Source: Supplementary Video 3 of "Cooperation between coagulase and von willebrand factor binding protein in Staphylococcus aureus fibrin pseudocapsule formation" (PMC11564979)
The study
S. aureus secretes two proteins, Coagulase (Coa) and von Willebrand factor binding protein (vWbp), that trigger clotting of host fibrinogen into fibrin. The authors film young biofilms of wildtype and deletion strains to ask what each protein does.

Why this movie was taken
It is one of three matching time-lapses (wildtype, no Coa, no vWbp). This file is probably the strain lacking vWbp, which still has Coa; the frames carry no label, so the genotype is unsure. Bacteria (cyan) constitutively express GFP from a plasmid. Red is Alexa Fluor 647-labelled fibrinogen added to the medium, used to visualise fibrin. Bacteria sit on the bottom of a glass-imaged well in brain heart infusion medium with 50 % human plasma, at 37 °C. Single panel, confocal, 63x oil objective; one image every 10 min, starting about 10 min after inoculation and running to about 160 min. No clock is printed; there is a scale bar of unstated length.

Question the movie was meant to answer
When and where does fibrin signal appear relative to the bacteria in this strain, and how do the bacteria and fibrin change over time?

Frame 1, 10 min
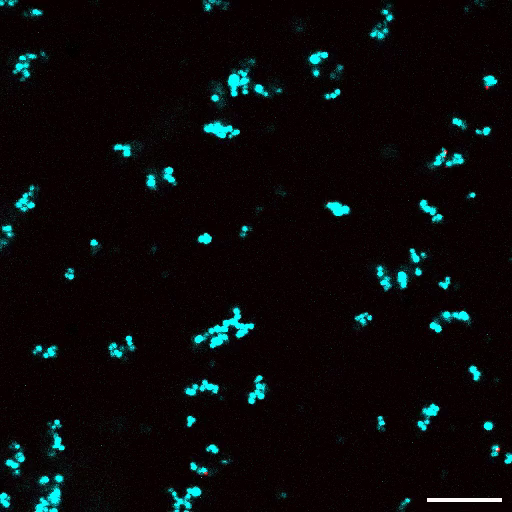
Staphylococcus aureus is turning a host defence, clotting, to its own use here. The medium supplies plasma prothrombin and fibrinogen. In other work, secreted Coa and vWbp each bind prothrombin and activate it without cutting it; the resulting staphylothrombin cleaves fibrinogen, which polymerises into fibrin. Coa also carries C-terminal fibrinogen-binding repeats and sits at the cell surface, inside a fibrin pseudocapsule (PMC10311078), whereas vWbp is needed for a looser outer mesh (PMC3257306). The genotype is not printed. Comparison with the two matching time-lapses makes a strain lacking Coa, with vWbp still present, more likely than the suggested vWbp deletion. If so, the movie asks what fibrin vWbp builds alone, and where.

At 10 min the bacteria are an inoculum newly settled on the glass. GFP shows single cocci, pairs and small irregular clusters, the form expected when daughters divide in alternating planes and stay attached. Wide bare areas separate them, and faint, blurred cells probably lie above the focal plane, perhaps still settling.

Clotting has barely begun, if at all. Between clusters the fibrinogen label is just above black and featureless, as expected of dissolved fibrinogen, and a couple of small unlabelled bodies stand out because they exclude it. Only a few bright specks touch cells. These could be first fibrin, fibrinogen captured by surface adhesins such as clumping factor A, or aggregates of labelled fibrinogen, which appear even with a strain lacking both coagulases (PMC10311078).

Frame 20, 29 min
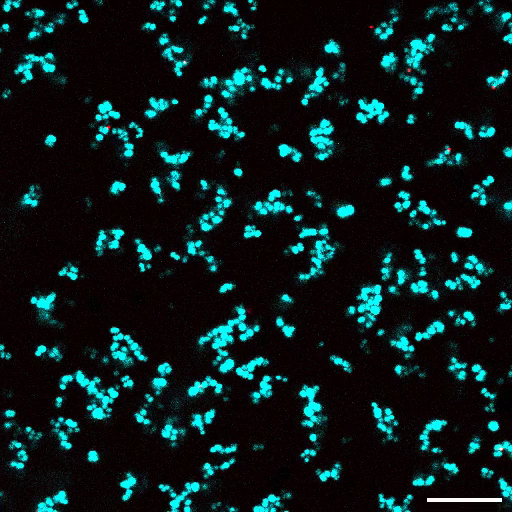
The population on the glass grows mainly by recruitment. *S. aureus* cannot swim, so gravity and convection probably bring cells down from the medium, as the blurred cells suggested earlier. Whole multicellular clusters now occupy ground that was bare at 10 min, and some landed beside established ones; each ten-minute step adds roughly fifty new cell groups and removes fewer than ten. Division alone could not build them there in such steps, since even fast-growing staphylococci need roughly 20 to 30 min to double. Many early clusters hold their positions, so they are probably attached. Some look slightly larger or looser, which could be division, rearrangement or new arrivals.

Fibrin assembly has not taken off, and the medium is still fluid: the small bodies that exclude the label sit in different places in each image. Labelled specks remain few and tiny, although some persist on the same clusters, which favours bound material over drifting aggregates. A few new specks have appeared at or near cells, but neither a coat nor a mesh is visible. Probably secreted coagulase, and the staphylothrombin it forms, are still too scarce; any thinner fibrin layer would be below detection.

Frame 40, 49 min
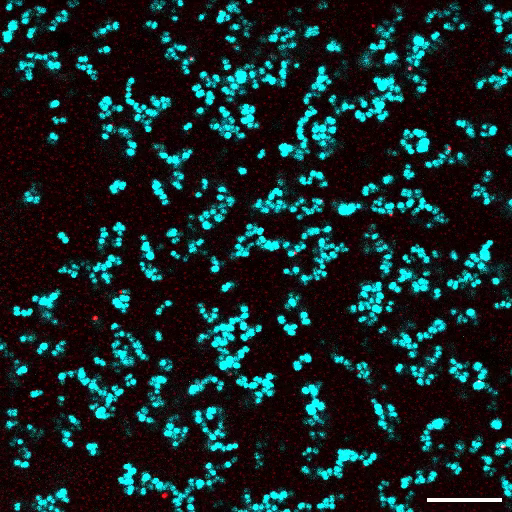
Clotting probably starts now. Within the last imaging step the fibrinogen label over bare ground roughly doubles, everywhere at once, as a fine scatter of dots. A rise this sudden, after four images with almost none, suits coagulase activity in the medium crossing a threshold better than slow adsorption of fibrinogen to glass, although adsorption or a focus change could contribute. The signal is widespread rather than centred on cells, so the enzyme or its product is probably spread through the plasma. No cell-hugging coat is visible; label is weaker beside cells than on open ground. Several larger specks have kept their places beside the same clusters, and a few new ones have appeared, including one on open ground.

Recruitment continues but falls off as the dots appear: about forty new cell groups land in the first step, including a curved chain that settles whole between two established clusters, and fewer than twenty in the second. Exchange still runs both ways, since a few groups leave. Neighbouring clusters now nearly join, mainly by landing, with some division probable.

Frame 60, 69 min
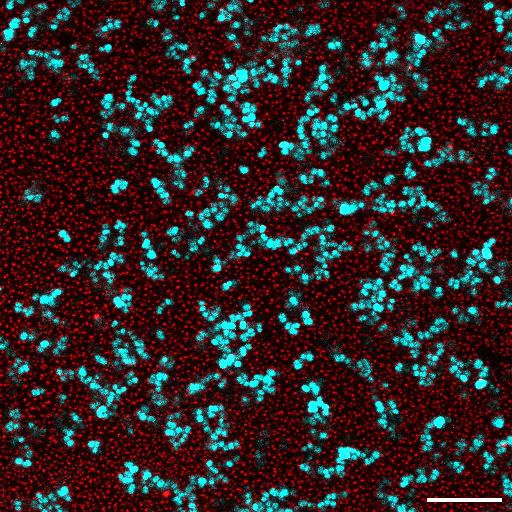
The medium has apparently set around the bacteria. In both imaging steps no new cell group lands and none leaves, although about twenty had still arrived in the step before, and the unlabelled bodies that had wandered until 40 min now mostly hold fixed positions. An exhausted supply of settling cells would end arrivals, but it would not also stop losses and pin inert bodies, so gelling of the plasma into a clot is the best explanation. In other work plasma clots with coagulase-producing S. aureus but not with a mutant lacking both coagulases (PMC10311078), so bacterial coagulase is the probable trigger; the movie does not report the enzyme itself.

The labelled dots brighten about two and a half fold on open ground while their spacing hardly changes, so existing sites gain material rather than multiplying. They may be points where a fine clot touches the glass, which is a guess, and fibrinogen adsorbed to glass could add to them. Ground far from cells carries as much as ground beside them. The larger specks dip at 60 min, then recover or strengthen. No fibres and no coat around cocci are resolved.

GFP per cell is falling while total GFP stays nearly constant and more cocci are resolved, which fits growth sharing GFP among daughters. Several isolated pairs still look like pairs, so growth is uneven.

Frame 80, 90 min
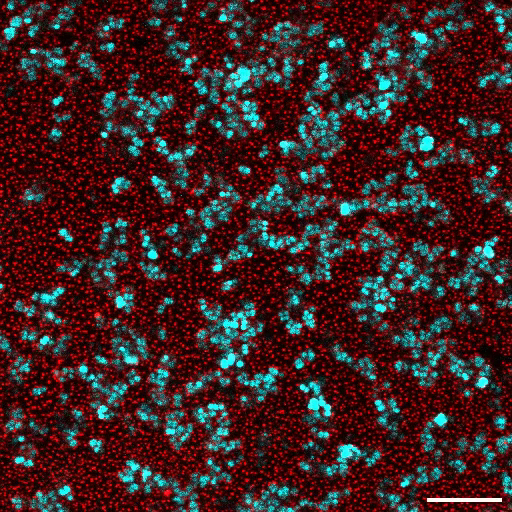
The bacteria are growing in place. Clusters keep their positions but fill in and widen, and the number of cocci resolved in the plane rises by roughly 15 to 20 % over the interval with no arrivals: the rosette and the chain beside it merge into a denser patch, and one isolated group of about three cells becomes a packet of six to eight. Some isolated pairs barely change, suggesting that cells leave lag at different times. GFP dims over both imaging steps in most cells, while a few clumps stay bright. Growth diluting GFP accounts for much of this, but total GFP in the plane now begins to fall too, so bleaching, reduced synthesis or focus drift may contribute.

The fibrinogen-labelled dots brighten in the first step, then level off, still separate. By 90 min a faint labelled haze also lies between and around cells in several clusters, bringing the label beside cells up to and just past that of open ground, and a thin curved labelled line emerges along the edge of one cluster. The haze may be fibrin forming close to cells or fibrinogen captured by surface adhesins; the line may be a short fibrin strand or the edge of such a deposit. Neither amounts to a coat around individual cocci.

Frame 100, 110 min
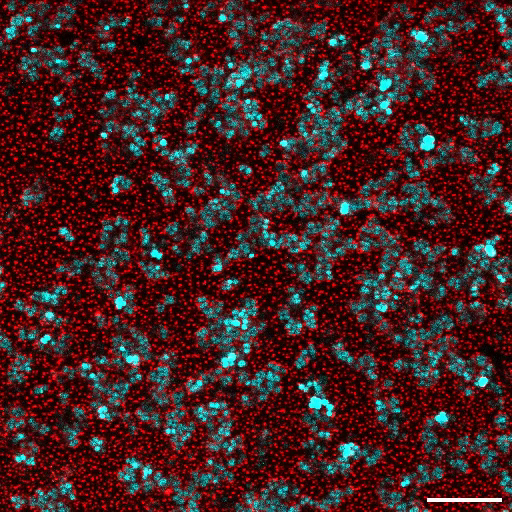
Labelled fibrinogen is now accumulating slightly faster around the bacteria than elsewhere. The haze that was patchy at 90 min strengthens at 100 min and again at 110 min, outlining many cluster margins and filling gaps between cocci, so ground bordering cells becomes about 13 % brighter than open ground. The dots on open ground brighten less and stay separate, so a gain or focus change alone would not easily explain this local build-up. The preference is small: in the two matching time-lapses at this age, label around cocci reaches two to three times that of open ground, as bright rings. The missing rings fit a strain without Coa, the coagulase held at the cell surface in other work (PMC10311078). What gathers here could be fibrin made with vWbp, or uncleaved fibrinogen captured by adhesins such as clumping factor A. The curved line at one cluster's edge brightens.

Clusters keep their places and become denser and slightly wider, with no new arrivals, so division accounts for most growth. GFP dims again in these packed clusters while scattered cells and clumps stay bright. That contrast favours dilution by growth over uniform bleaching, with the bright cells perhaps dividing slowly, although stacked cells would also look bright.

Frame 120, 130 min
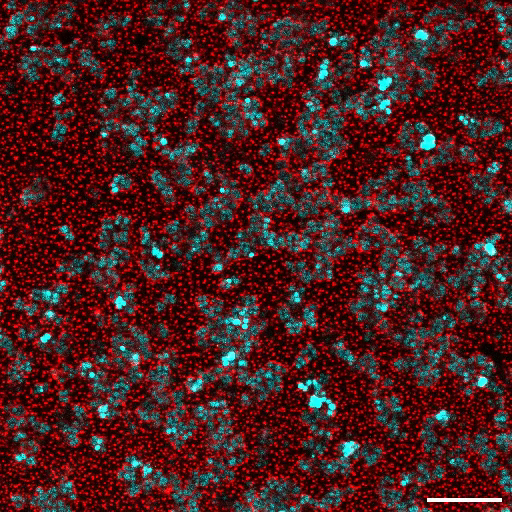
Fibrinogen-derived material keeps accumulating, slowly and now almost evenly. Over both imaging steps the label rises by a similar fraction, a little under a tenth, along cluster margins and on open ground, so the small preference for cells no longer grows. It shows best in the seams where neighbouring clusters meet, partly as short curved segments, and the line at one cluster's edge persists. Still no ring encloses individual cocci as in the matching time-lapses, which keeps Coa's absence the likelier reading; adhesin-bound fibrinogen is not excluded. The dots stay separate and keep their positions, and the dot-free patches persist, so the carpet behaves as a fixed surface deposit. Any fine clot above it is not resolved.

Clusters stay anchored and their footprints hardly widen, yet more cocci are resolved inside them as GFP dims further. Daughters are therefore probably packing into the existing space, and dilution by growth remains a good explanation for part of the dimming. Total GFP in the plane also declines, so bleaching, focus drift or oxygen-limited GFP maturation in packed cells probably adds to it. A few bright cells also fade in place, while the brightest clumps keep their shape, so those clumps are probably dividing little, although saturation could hide modest dimming.

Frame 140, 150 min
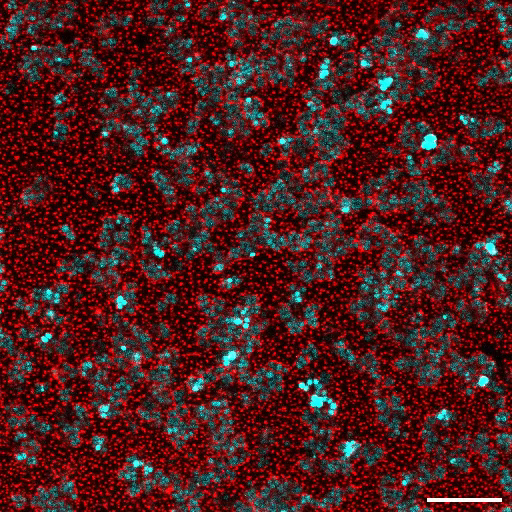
The young biofilm is consolidating rather than spreading. Cocci keep their neighbours and anchorage, no new cluster lands, and footprints barely change. Only slightly more cocci are resolved than at 130 min, so growth in this plane is levelling off, or daughters are packing too tightly or stacking out of focus; one plane cannot separate these. GFP dims slightly again in packed clusters, while the bright clumps largely keep their brightness and form. Dimming with so little gain in cells leaves bleaching, focus drift and limited oxygen as alternatives to dilution.

Fibrinogen-derived material changes little. The label rises by only a few per cent, equally beside cells and on open ground, so the deposit is persisting rather than concentrating at the bacteria. No ring forms around individual cocci. Fibrin made with vWbp or captured fibrinogen could both give this weak, uneven margin. The dots stay separate, with no extended mesh resolved. The thin curved labelled line along a cluster's edge, first seen around 90 min, is still in place: it may be a short fibrin strand or the edge of a deposit.

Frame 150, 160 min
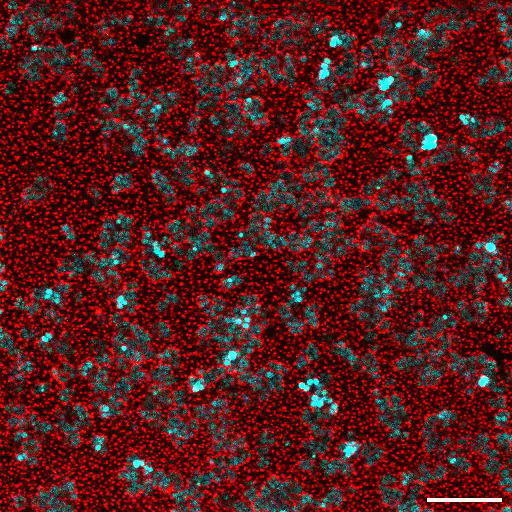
The anchored biofilm keeps its structure while its brightest GFP cells change together. In one imaging step nearly a tenth of the bright cells across the field lose more than a third of their GFP, far more than in any recent step, and a few other cells brighten. A clump beside a dim cluster that had been fading slowly now almost disappears, leaving its neighbours in place. Because the losses are simultaneous and widespread, and the surface dots also lose contrast, a slight shift of the plane relative to the biofilm is the likeliest cause. Detachment of a few cells or lysis with loss of GFP could add to it, but detachment is less likely if the clot holds everything in place.

Fibrinogen label rises more in this step on open ground, by about 14 %, than along cluster margins, largely as a haze between the dots, which stay separate; the plane shift may contribute. The curved line persists. Overall, clotting and the surface dots came first, from about 49 min, when arrivals and losses also stopped, and weak cell-associated material followed from 90 to 110 min. Rings around cocci never formed, unlike in both matching time-lapses. That fits a strain with vWbp but without Coa, although the frames carry no label.

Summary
*S. aureus* secretes coagulases that activate host prothrombin without cutting it, and the resulting staphylothrombin converts fibrinogen to fibrin (known from other work). Here the bacteria first colonise the glass and the plasma then apparently clots around them. From 10 to about 49 min, clusters settle onto bare ground faster than division could place them there, while fibrinogen label is limited to scattered specks. At 49 min a fine scatter of dots appears over all open glass in a single step, then brightens on fixed sites. Arrivals and departures of clusters stop together, and drifting unlabelled bodies become fixed, by about 60 min. Clusters then fill in by division and widen until about 110 min; the number of resolved cocci rises about 1.7-fold from 60 to 130 min and then levels off. GFP per cell falls from about 49 min, with some cells staying bright until the final step, when many bright cells dim at once. Weak label gathers around clusters from about 90 min, reaching only about 13 % above open ground. No ring-like pseudocapsule and no extended fibre mesh is resolved.

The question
Timing and location are fairly clear: specks at 10 min, surface dots everywhere at 49 min, and a weak, uneven accumulation at cluster margins from 90 min. Fibrin signal is therefore spread across the field rather than held at the cells. The two matching time-lapses both develop bright rings around cocci, with label about two to three times that of open ground, and the paper's captions say that only the Coa-deficient biofilm lacks pseudocapsules. This file is therefore more likely the Coa deletion, with vWbp present, than the vWbp deletion suggested in the background. The pattern fits vWbp clotting the medium without building a cell-bound coat, as expected if Coa does that close to the surface (PMC10311078); in a collagen gel, however, a *coa* mutant still made irregular pseudocapsules (PMC3257306). The label cannot distinguish fibrin from adsorbed or adhesin-bound fibrinogen, dim GFP is not a cell count, and a single plane could miss fibres above the glass.

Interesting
1. Settling and detachment both stop when the dots appear, and inert bodies freeze in place. The medium has probably gelled, so the clot would fix the founding population of the biofilm. I am confident of the coincidence, and fairly confident of the cause. Tracer beads in the medium and a staphylothrombin inhibitor would test it.

2. Open glass gains closely spaced dots that stay separate, while a few dot-free patches persist. They may be contact points of a fine clot, small arrested fibrin deposits or adsorbed fibrinogen. The sudden onset favours clotting, and the carpet is sparser in both matching time-lapses. Cell-free plasma wells, z-stacks and a fibrin-specific antibody would separate these.

3. GFP becomes strongly uneven: most cells dim while a few stay bright. Total GFP is nearly constant to about 69 min as cocci multiply, which fits dilution, then falls by about 30 % by 160 min, so bleaching, focus, oxygen limitation or plasmid loss must add something. A chromosomal reporter, a DNA stain and reduced illumination would help.

